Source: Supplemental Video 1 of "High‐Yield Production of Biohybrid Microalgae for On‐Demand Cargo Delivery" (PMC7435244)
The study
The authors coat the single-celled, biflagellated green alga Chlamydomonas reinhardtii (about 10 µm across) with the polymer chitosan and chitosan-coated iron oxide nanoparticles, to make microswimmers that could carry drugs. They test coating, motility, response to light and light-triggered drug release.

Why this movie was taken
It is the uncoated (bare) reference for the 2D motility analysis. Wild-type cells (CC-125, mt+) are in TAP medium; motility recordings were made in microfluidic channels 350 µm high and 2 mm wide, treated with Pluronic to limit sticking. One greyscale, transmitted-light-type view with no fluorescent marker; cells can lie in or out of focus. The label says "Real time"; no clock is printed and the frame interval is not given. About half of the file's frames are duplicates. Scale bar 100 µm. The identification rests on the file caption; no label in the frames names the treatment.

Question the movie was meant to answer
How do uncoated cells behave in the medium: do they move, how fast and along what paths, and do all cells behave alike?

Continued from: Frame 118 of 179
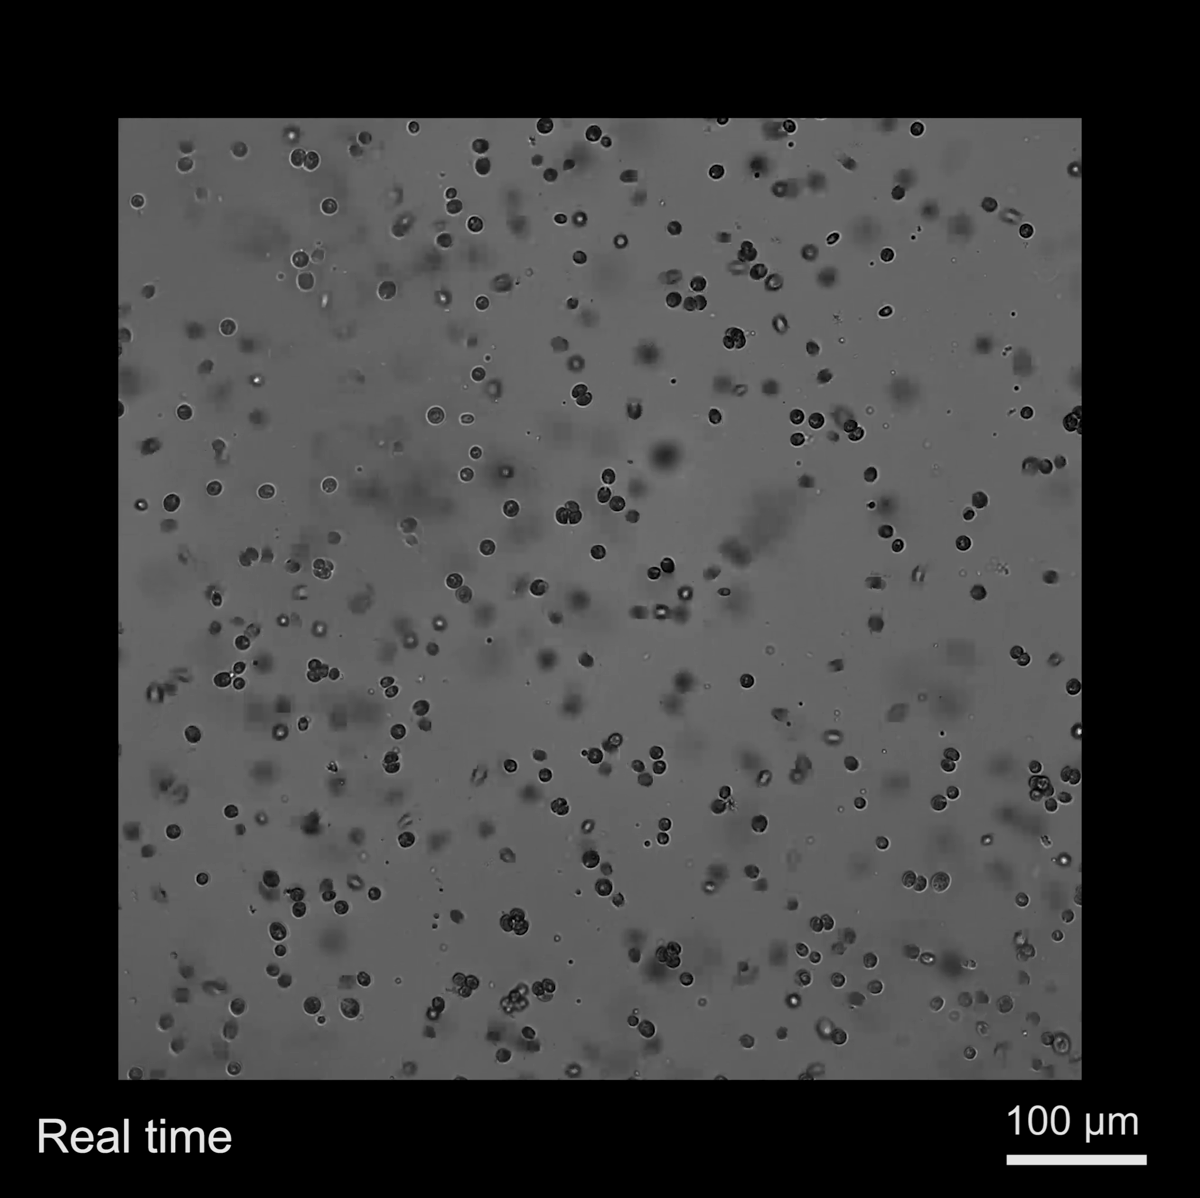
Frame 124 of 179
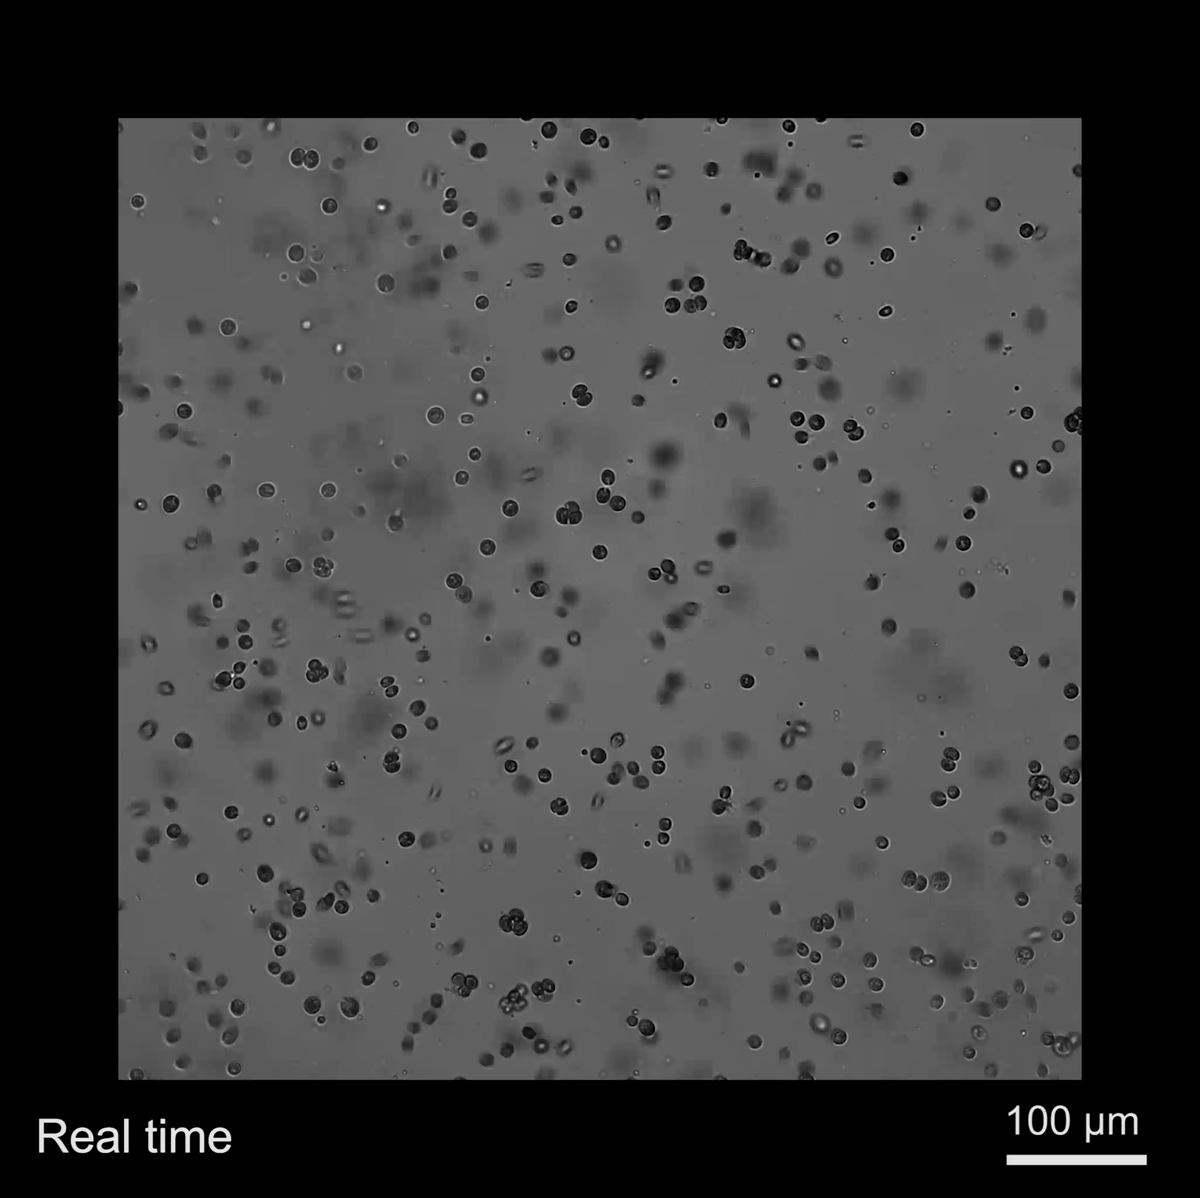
The swimmers keep reorienting in depth, and one cell near the centre gives a clear example. It holds position as a round, bright-centred body through roughly the first half of the interval, then becomes a streaked oval and travels about 19 µm, almost all of it late. It was probably pointing along the viewing axis before steering into the plane; a pause in flagellar beating followed by a restart is possible, but would not alone explain the changed outline.

Nearby, what looked like one dark oval proves to be two overlapping cells: an elongated swimmer leaves by about 25 µm and overlaps a blurred cell, while its former partner stays. A grey blur to the right gains a sharp bright centre while shifting only about 6 µm, as expected if it moves through focus.

Most compact fours remain fixed, and a few sharp singles creep 5 to 8 µm in differing directions. The cell that came up against a settled pair now shifts only about 4 µm and looks as sharp as the pair. A slow swimmer may thus be joining the settled fraction, though whether it sticks or has merely slowed cannot yet be told.

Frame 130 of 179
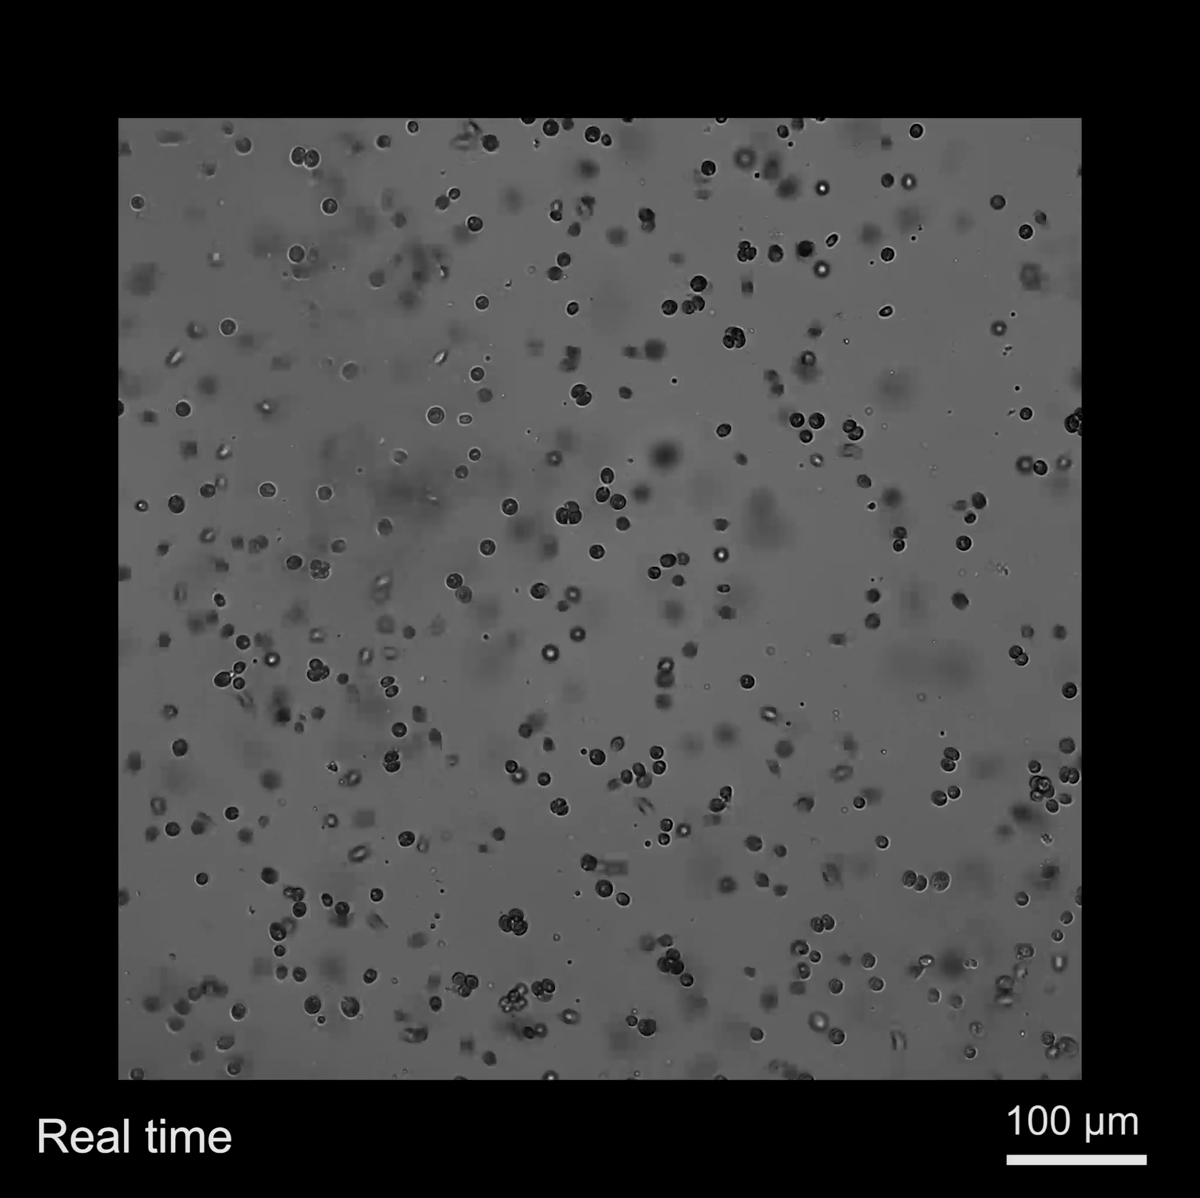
The swimmers continue to steer independently through depth. Right of centre, one oval cell travels about 21 µm along a bent track, and its heading swings roughly a quarter turn in even steps. Unequal flagellar force would steer it this way, although part of a helical roll remains possible.

Nearby, what looked like one dark blur proves to be two cells, which end about 22 µm apart, one of them now bright-centred. They were probably stacked at different depths rather than held in one wall. The reverse happens above them: a ringed oval and a dark, blurred cell travel about 15 and 21 µm toward each other until their outlines overlap. Their opposite headings rule out a shared current, and their different focus suggests a crossing rather than contact.

Another ringed oval moves about 16 µm and stops short of overlapping a settled pair, appearing beside it; whether it sticks cannot yet be judged. Most compact fours and trios have not moved.

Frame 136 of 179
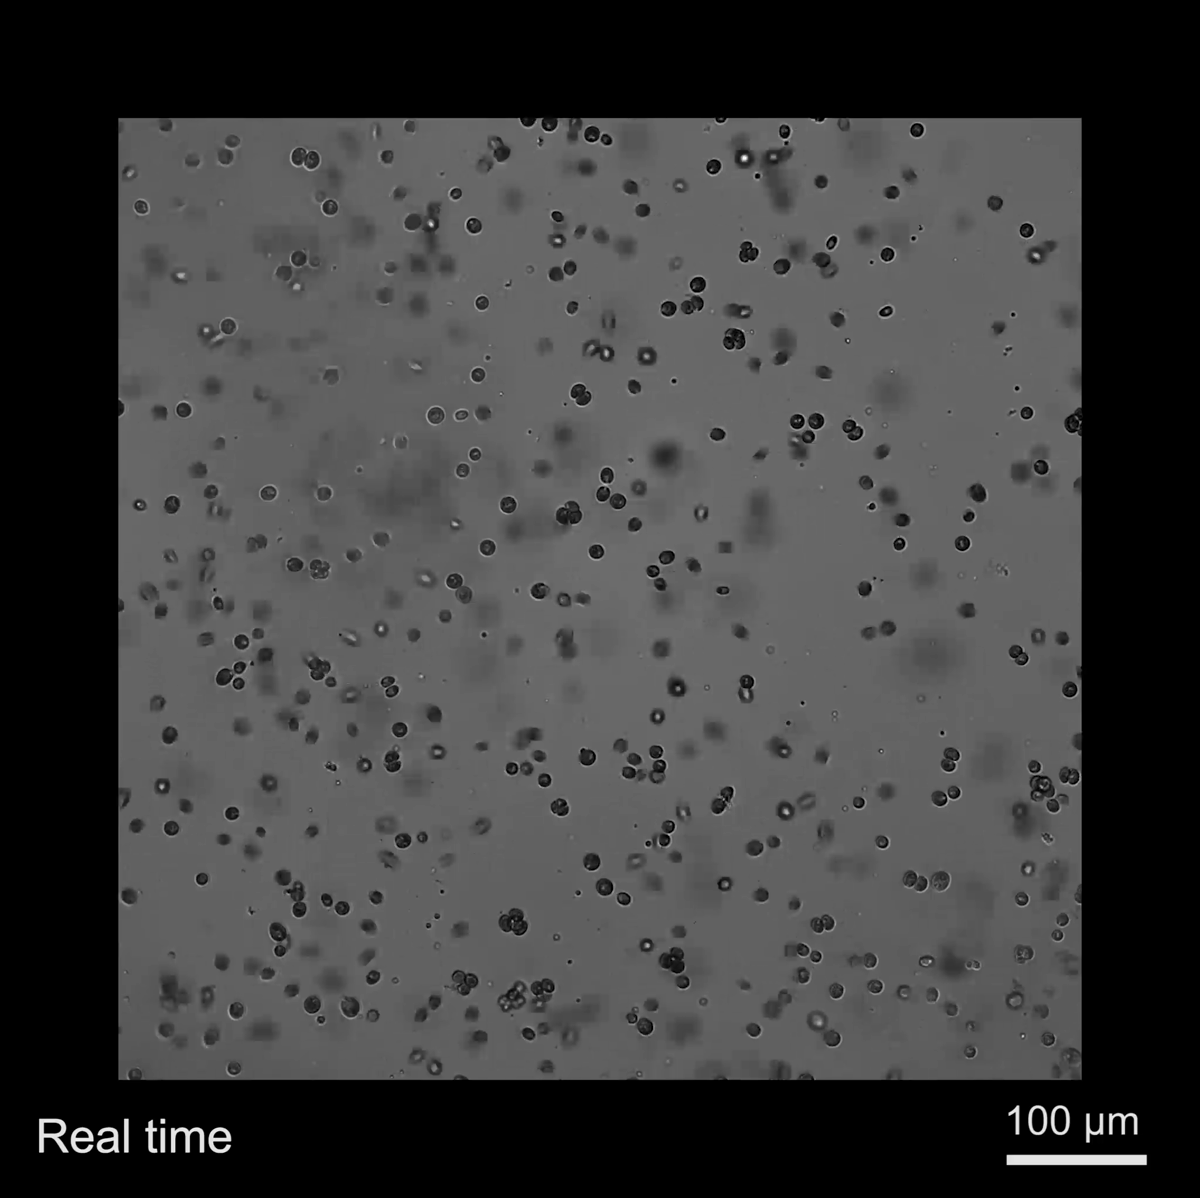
The swimmers keep moving both across the view and through its depth. In the lower left, one ringed oval swims about 21 µm nearly straight in even steps toward a settled cell, which hardly moves.

Near the centre, two bright-centred cells start about 24 µm apart and converge until they form one dark, overlapping outline. Their optical change suggests that depth or tilt altered as they closed in, so overlap need not mean contact. Just to the right, a column of three cells loosens, and its lower two members diverge by about 10 µm each as they gain bright centres. They were probably stacked swimmers, not unreleased daughters.

Elsewhere, one cell beside a compact cluster gains a bright centre almost in place, while another farther left loses its own. The cluster stays sharp, so focus drift is unlikely; movement in depth or tilting is more probable. Most compact groups remain fixed.

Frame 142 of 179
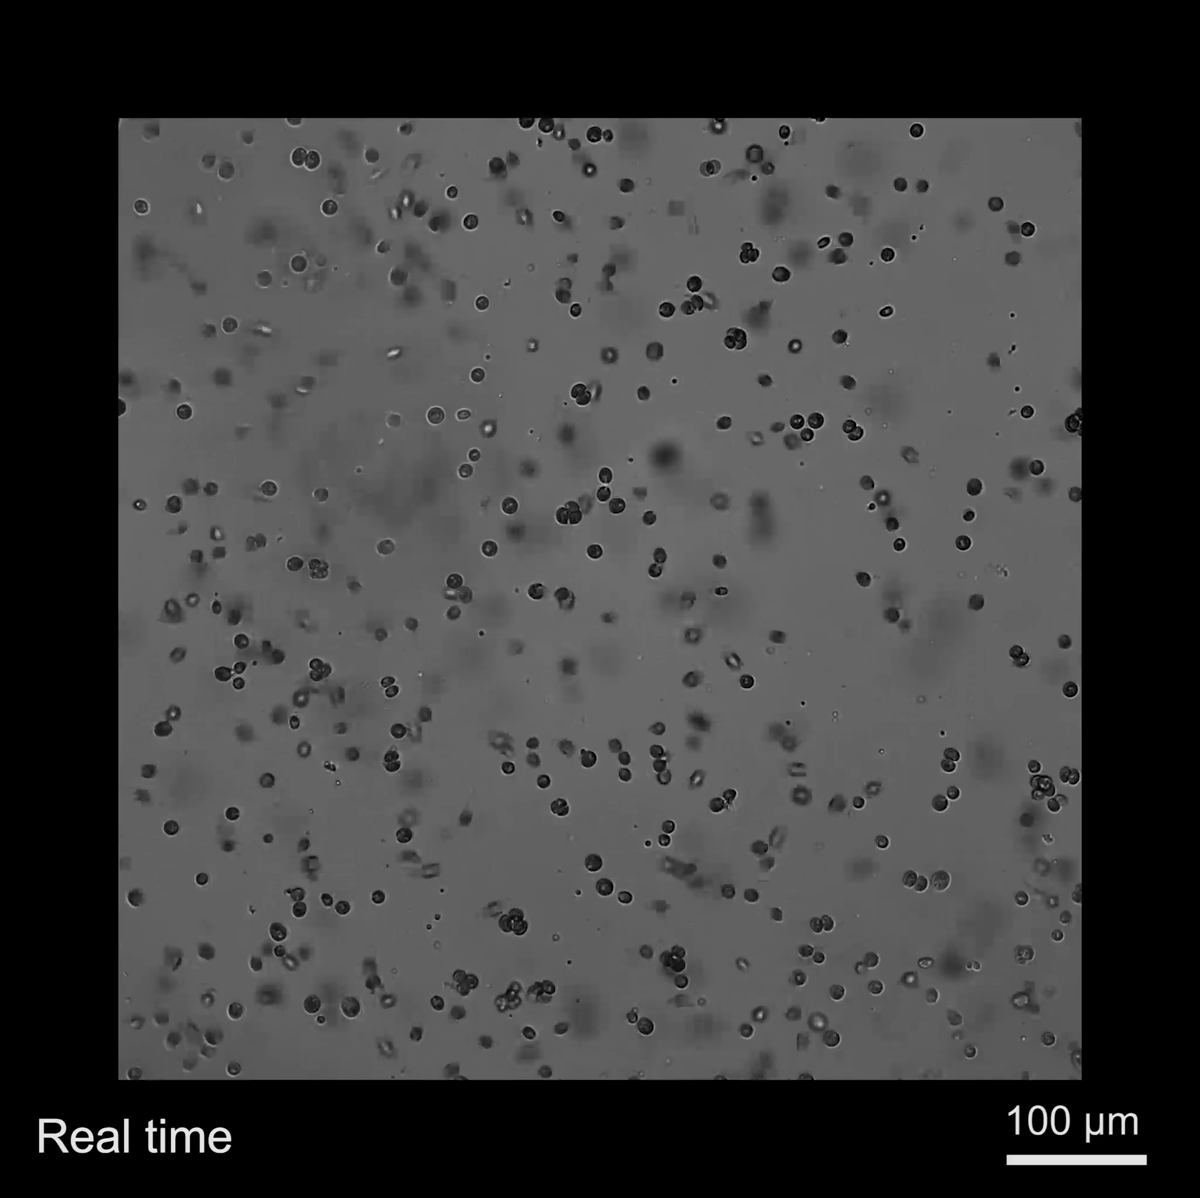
The swimmers again pass settled cells without being captured or recruiting them. Just right of centre, a bright-centred cell that overlaps one side of a sharp, settled cell emerges on its opposite side as an oval, about 25 µm along, while the settled cell barely shifts; it probably crossed at a different depth. Above it, another oval leaves the edge of a settled trio and travels roughly 25 µm. A third covers about 24 µm toward another compact trio and ends beside it, too recently to tell whether it will pass or stick. None of these groups is visibly displaced.

Two nearby cells change optically in opposite directions: one loses its bright centre while shifting about 7 µm, and the other, a dark blur, gains one almost in place. Settled cells between them stay sharp, so movement in depth or tilting remains more likely than focus drift. The uncoated population therefore still combines sustained, independent swimming with a persistent non-travelling fraction.

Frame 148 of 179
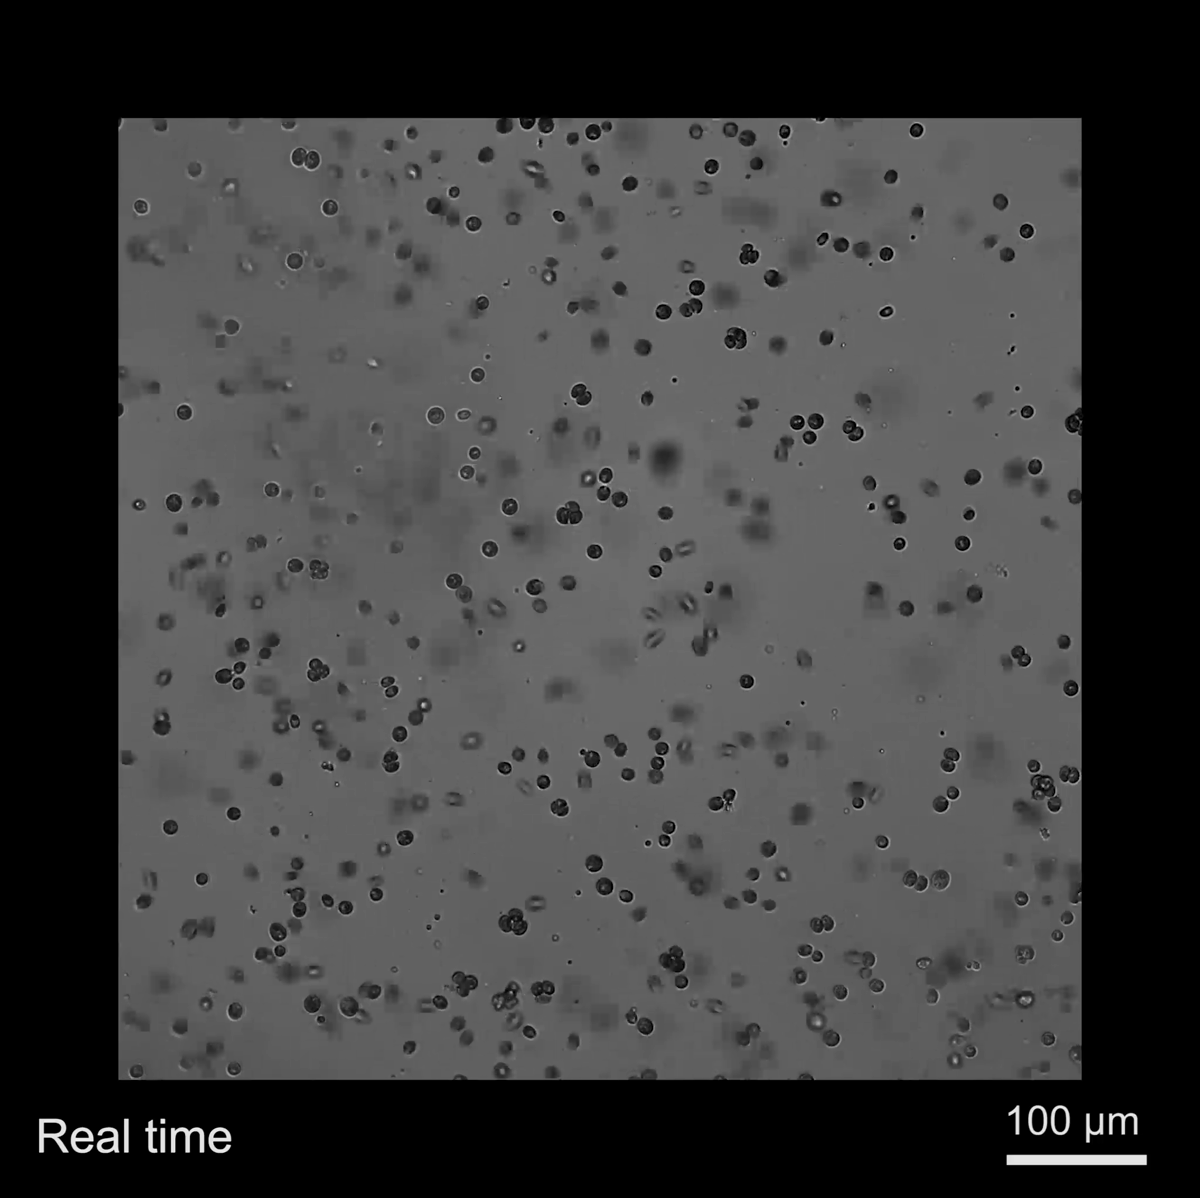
The swimmers continue to slide past settled groups without sticking. In the lower middle of the view, an oval cell starting at one edge of a compact cluster crosses along its border and leaves the other side, about 30 µm along a nearly straight path in small, regular steps. The cluster neither turns nor follows, so the two probably lie at different depths, or the swimmer's flagella carry it clear after a brief touch.

Above it, another oval advances about 21 µm while becoming round and ringed, as expected if it tilts toward the viewing axis. Higher still, a faint grey cell gains a sharp bright centre almost in place, while a nearby dark cell shifts about 18 µm and becomes more blurred. Settled cells around them stay sharp, so these two are probably changing depth or tilt in different ways, not drifting together.

Most compact groups remain where they were, with no visible shift between the travelling and non-travelling fractions.

